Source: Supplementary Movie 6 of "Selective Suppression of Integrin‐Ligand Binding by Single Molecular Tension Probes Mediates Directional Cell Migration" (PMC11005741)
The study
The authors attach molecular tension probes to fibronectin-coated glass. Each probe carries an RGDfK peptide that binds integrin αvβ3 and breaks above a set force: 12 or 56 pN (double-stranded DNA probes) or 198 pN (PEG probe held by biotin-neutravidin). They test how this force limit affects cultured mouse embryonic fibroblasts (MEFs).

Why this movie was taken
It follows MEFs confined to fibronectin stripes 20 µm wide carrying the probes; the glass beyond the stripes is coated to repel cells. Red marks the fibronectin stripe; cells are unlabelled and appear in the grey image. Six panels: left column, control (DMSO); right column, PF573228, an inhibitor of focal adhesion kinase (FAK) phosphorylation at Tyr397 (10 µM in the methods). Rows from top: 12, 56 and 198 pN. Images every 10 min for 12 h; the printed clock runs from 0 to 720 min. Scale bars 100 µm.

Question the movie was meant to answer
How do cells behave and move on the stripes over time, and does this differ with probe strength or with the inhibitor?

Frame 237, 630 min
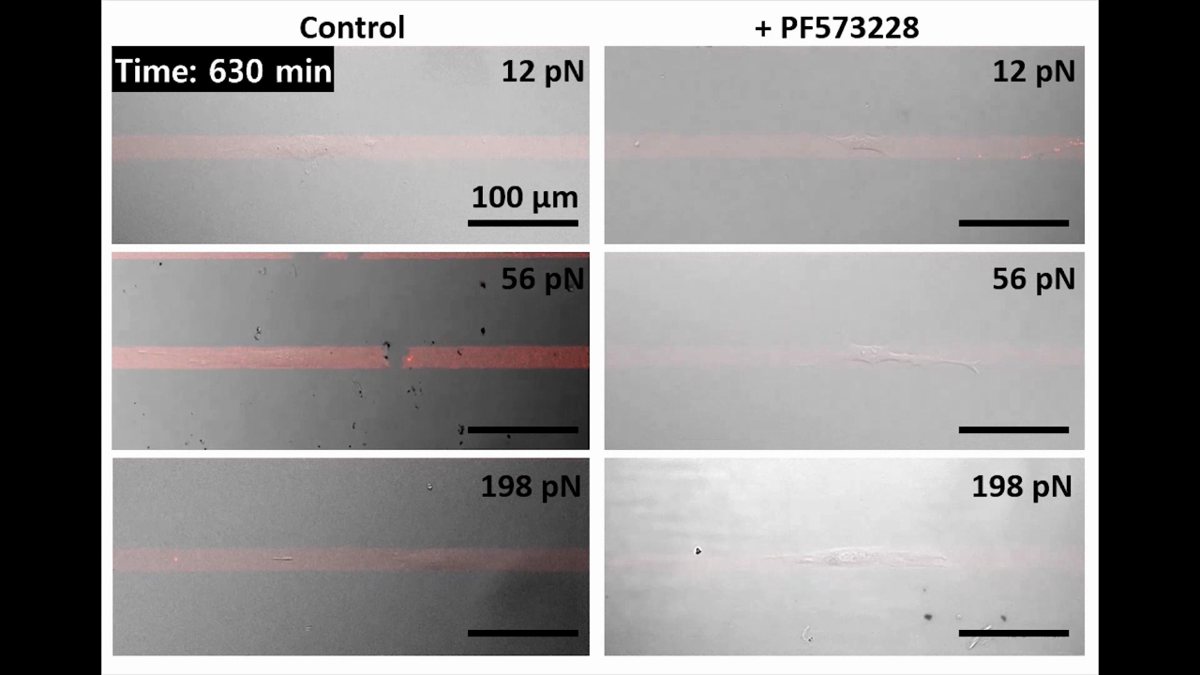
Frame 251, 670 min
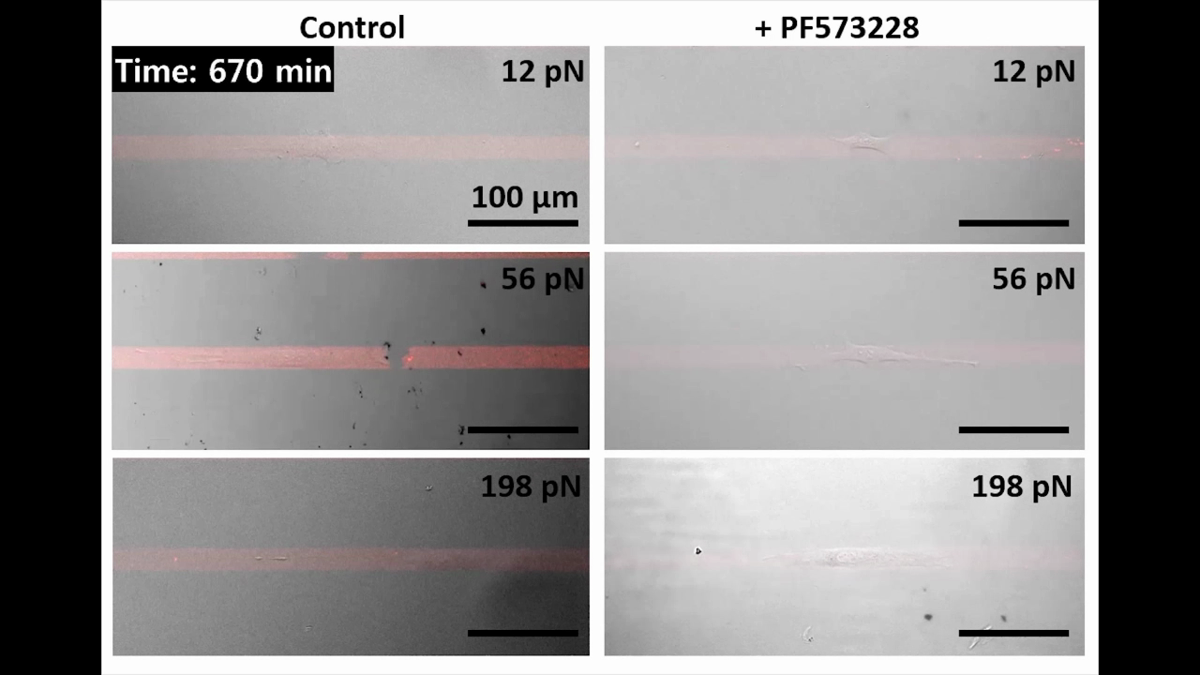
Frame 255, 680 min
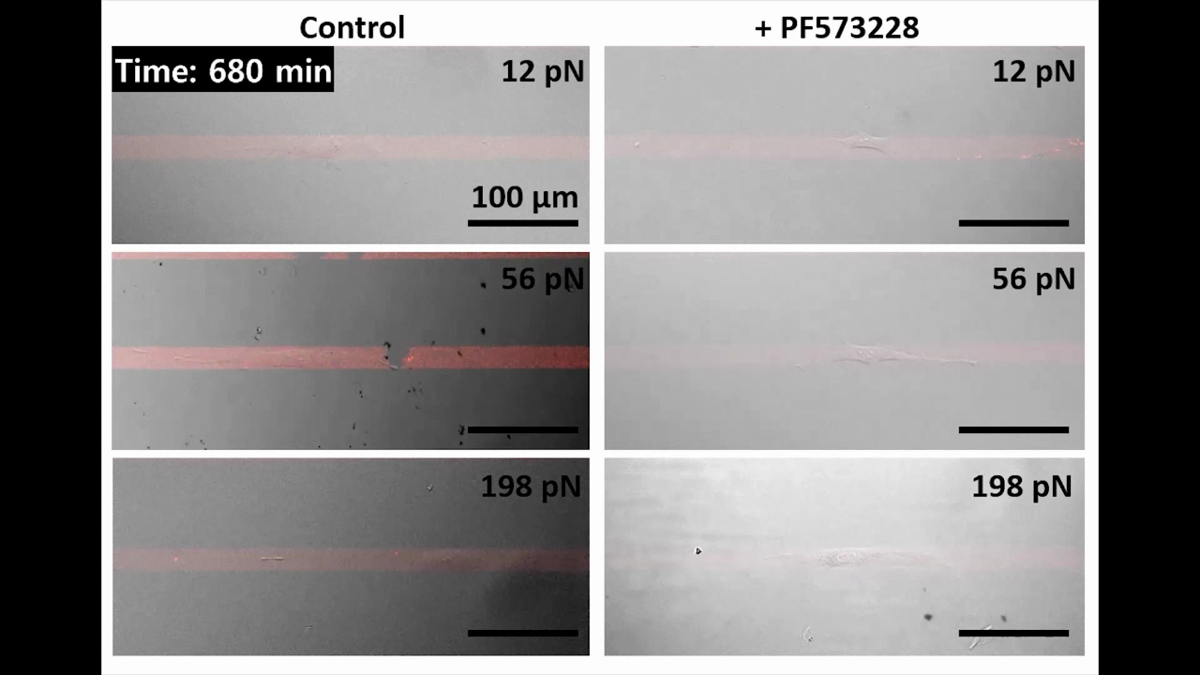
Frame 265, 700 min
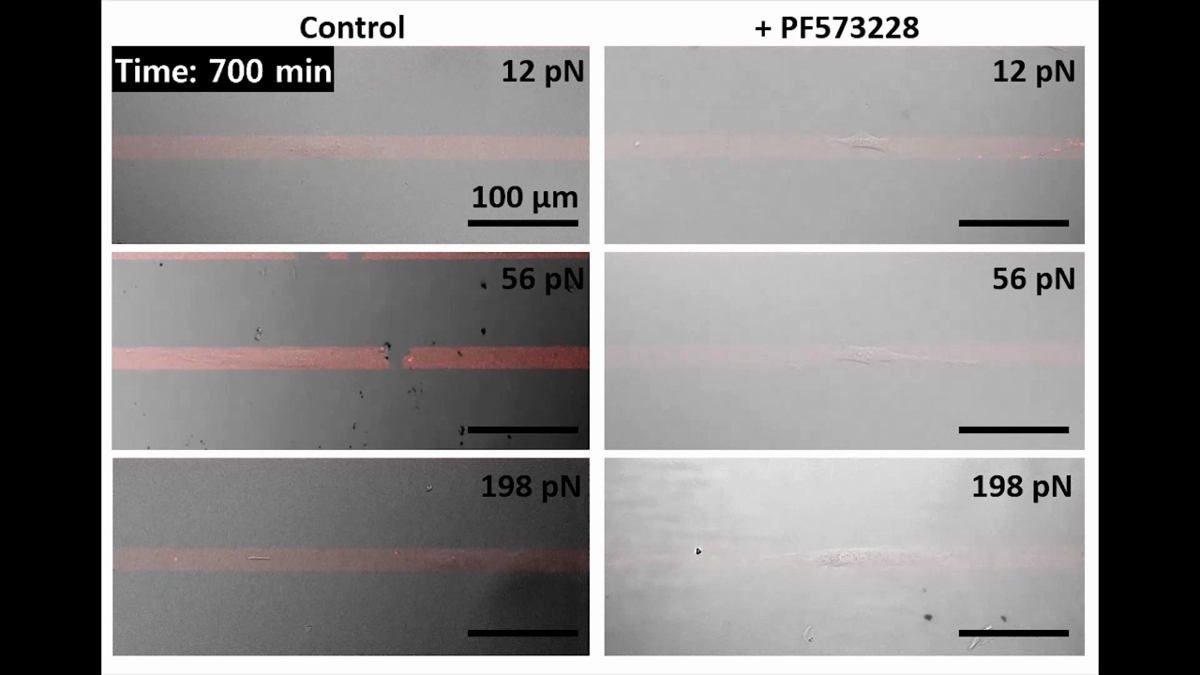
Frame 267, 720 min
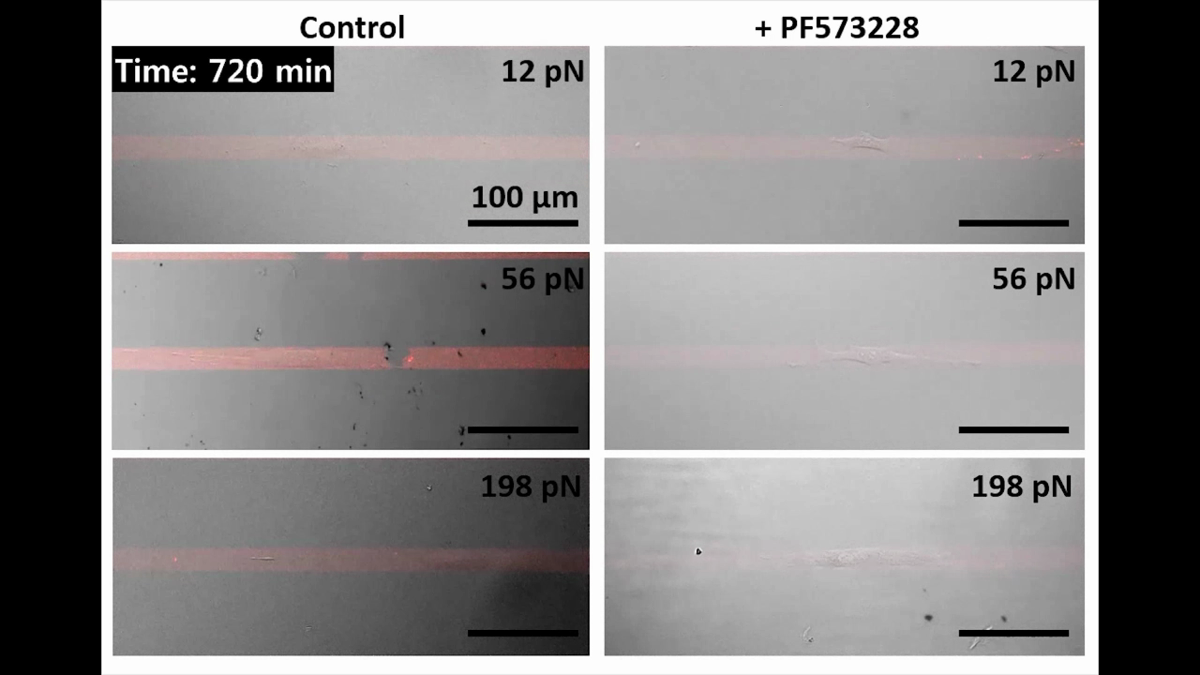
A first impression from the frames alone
The separated rod reverses, briefly becomes two beads, and rejoins while its parent does not turn back. After hours of forward travel the rod slows and slides back by roughly 25 µm over about an hour, splitting into two beads and returning to one rod. The parent body stays ahead, so contraction toward the cell cannot explain it. Elastic recoil of a snapped tether would normally finish within seconds to minutes, whereas this spans several 10 min samples, which favours motility of the fragment itself or pulling by adhesions behind it. The bead-and-rejoin step may be a contraction or pearling cycle.

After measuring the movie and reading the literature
A shed cell tail crawls, then turns back
In one filmed mouse fibroblast, a piece of tail that had broken off kept moving along the fibronectin stripe for hours, then turned and crept back about 27 µm in 80 minutes, while the cell it came from did not turn back.

What could not be tested comes first. This is one fragment from one cell, 1 of 6 panels, and 0 of 3 other movies opened show a clear repeat. Nothing labels actin, adhesions, membrane or nucleus. What drives the fragment is therefore inferred.

What is seen is solid. A fibroblast on a strong-probe (198 pN, control) stripe drags a long tail that thins and breaks between about 310 and 380 min. The piece left behind becomes a thin rod and follows its parent at 0.35 µm/min until 600 min. It slows, stops near 620 min and goes back. The centroid retreats about 27 µm by 700 min, in 8 of 8 intervals, whichever of four thresholds is used. Two specks on the stripe move a pixel or less. By 720 min the rod has stepped about 6 µm forward.

The parent does not turn back, but it nearly stalls: about 7 µm of advance from 620 to 720 min by one measure, none by another, in a dark corner of the image.

The rod reverses by lengthening from its former rear, from 14.5 to 27.3 µm, separating into a bead and a longer piece at 670-680 min, and becoming one piece again at 690. It is necked again at 720. That resembles crawling by extension and retraction, though passive pearling of a stretched rod is not excluded. I do not claim that the rod's thick end changes sides: only 2 of 8 states lean that way.

Is it free? A line detector that finds the attached tail and the cell's thin trailing tail finds nothing in the forward-phase gap (p=0.72) or behind the rod during reversal (p=0.21), and an injected faint line would have been found. Against this, the gap ahead during reversal is slightly above empty stripe (p=0.026, uncorrected). A link finer than this compressed video resolves remains possible.

Recoil after a snap fits poorly with eight gradual steps. I put own motility at 65% and pulling from behind at 20%. The first reader had the facts right and named both, without separating them.

The paper does not discuss the rod; Figure 5A outlines only the cell body at 12 h. Nearest is the blebbisome paper: pieces left by retracting cells, embryonic fibroblasts included, severed from a tube and motile on their own. Whole cells on lanes reverse too. What is left as new is one rod-shaped fragment on a lane that turns back: an added case, not a new class.

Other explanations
1) Pulled from behind by a thin fibre or adhesions (about 20%). For: rear leads; the fall in speed could be load. Against: no line behind (p=0.21), and an injected faint line would have shown; the step forward at 720. A thinner fibre is not excluded.
2) Link to the parent, first dragging then slackening (about 8%). For: rod and cell move the same way for hours; the parent slows around the time the rod turns; weak excess ahead in reversal (p=0.026). Against: no line in the forward phase (p=0.72), when drag would need one; slackening alone does not carry it 27 µm back unless something pulls.
3) Elastic recoil after a snap (about 3%). Against: 8 gradual steps after a slowdown from 590 min.
4) Drift, flow or debris (about 2%). Against: specks still, rod changes length.
5) Remainder (about 2%): a second small object arriving at 670 and fusing. Against: the rod's rear was already at 264 px at 660.
Bead step: passive pearling is not excluded. It coincides with the greatest length and is undone as the ends approach, which suits extension and retraction, but that is inference from two or three frames.

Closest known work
Nearest: PMC11906356 (opened at keyword passages), blebbisomes. Same: a retracting cell leaves an attached portion, the linking nanotube is severed, the piece is up to 20 µm, motile independent of cells, without definable nucleus; MEFs make them, and those experiments used fibronectin-coated glass. Differs: defined by constant blebbing; here a thin rod on a stripe, no blebs resolved, contents unknown. Left as new: in the passages read, no lane-confined rod that lengthens, necks and turns back.
PMC11062138 (opened at passages): whole cells on lanes reverse spontaneously, long-lasting rear protrusions favour it, oscillations 10-60 min. Differs: whole cells.
PMC7842913 (opened at passages): failed rear retraction fragments cells, MEFs included. Differs: bacterial effector, fragment motion not described in what I read.
Abstracts only: PMC5206284 (fragments switch between still and moving; model), PMC7500557 (states nucleus might be dispensable for 1D and 2D migration), PMC13419584 (motile neutrophil cytoplasts).

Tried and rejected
Drift (specks still); repeated frames; single jump; threshold choice. My first tether test was quoted one-sidedly: in the rod rows the gap ranged 0.0013 to -0.0086 and an empty control reached -0.0066. A second version had no power: the attached tail scored like empty stripe. Both are replaced by a check. Shape polarity flip rejected as evidence: 2 of 8 states. Moving pieces in the other five panels: none clear; the 56 pN control arc at x 115-140 could not be made out as a separate piece, and a small rear piece in 56 pN + inhibitor stays near x=800. A check missed the rod; a check was empty. Ten searches found no identical report, but older fragment literature is poorly covered here.

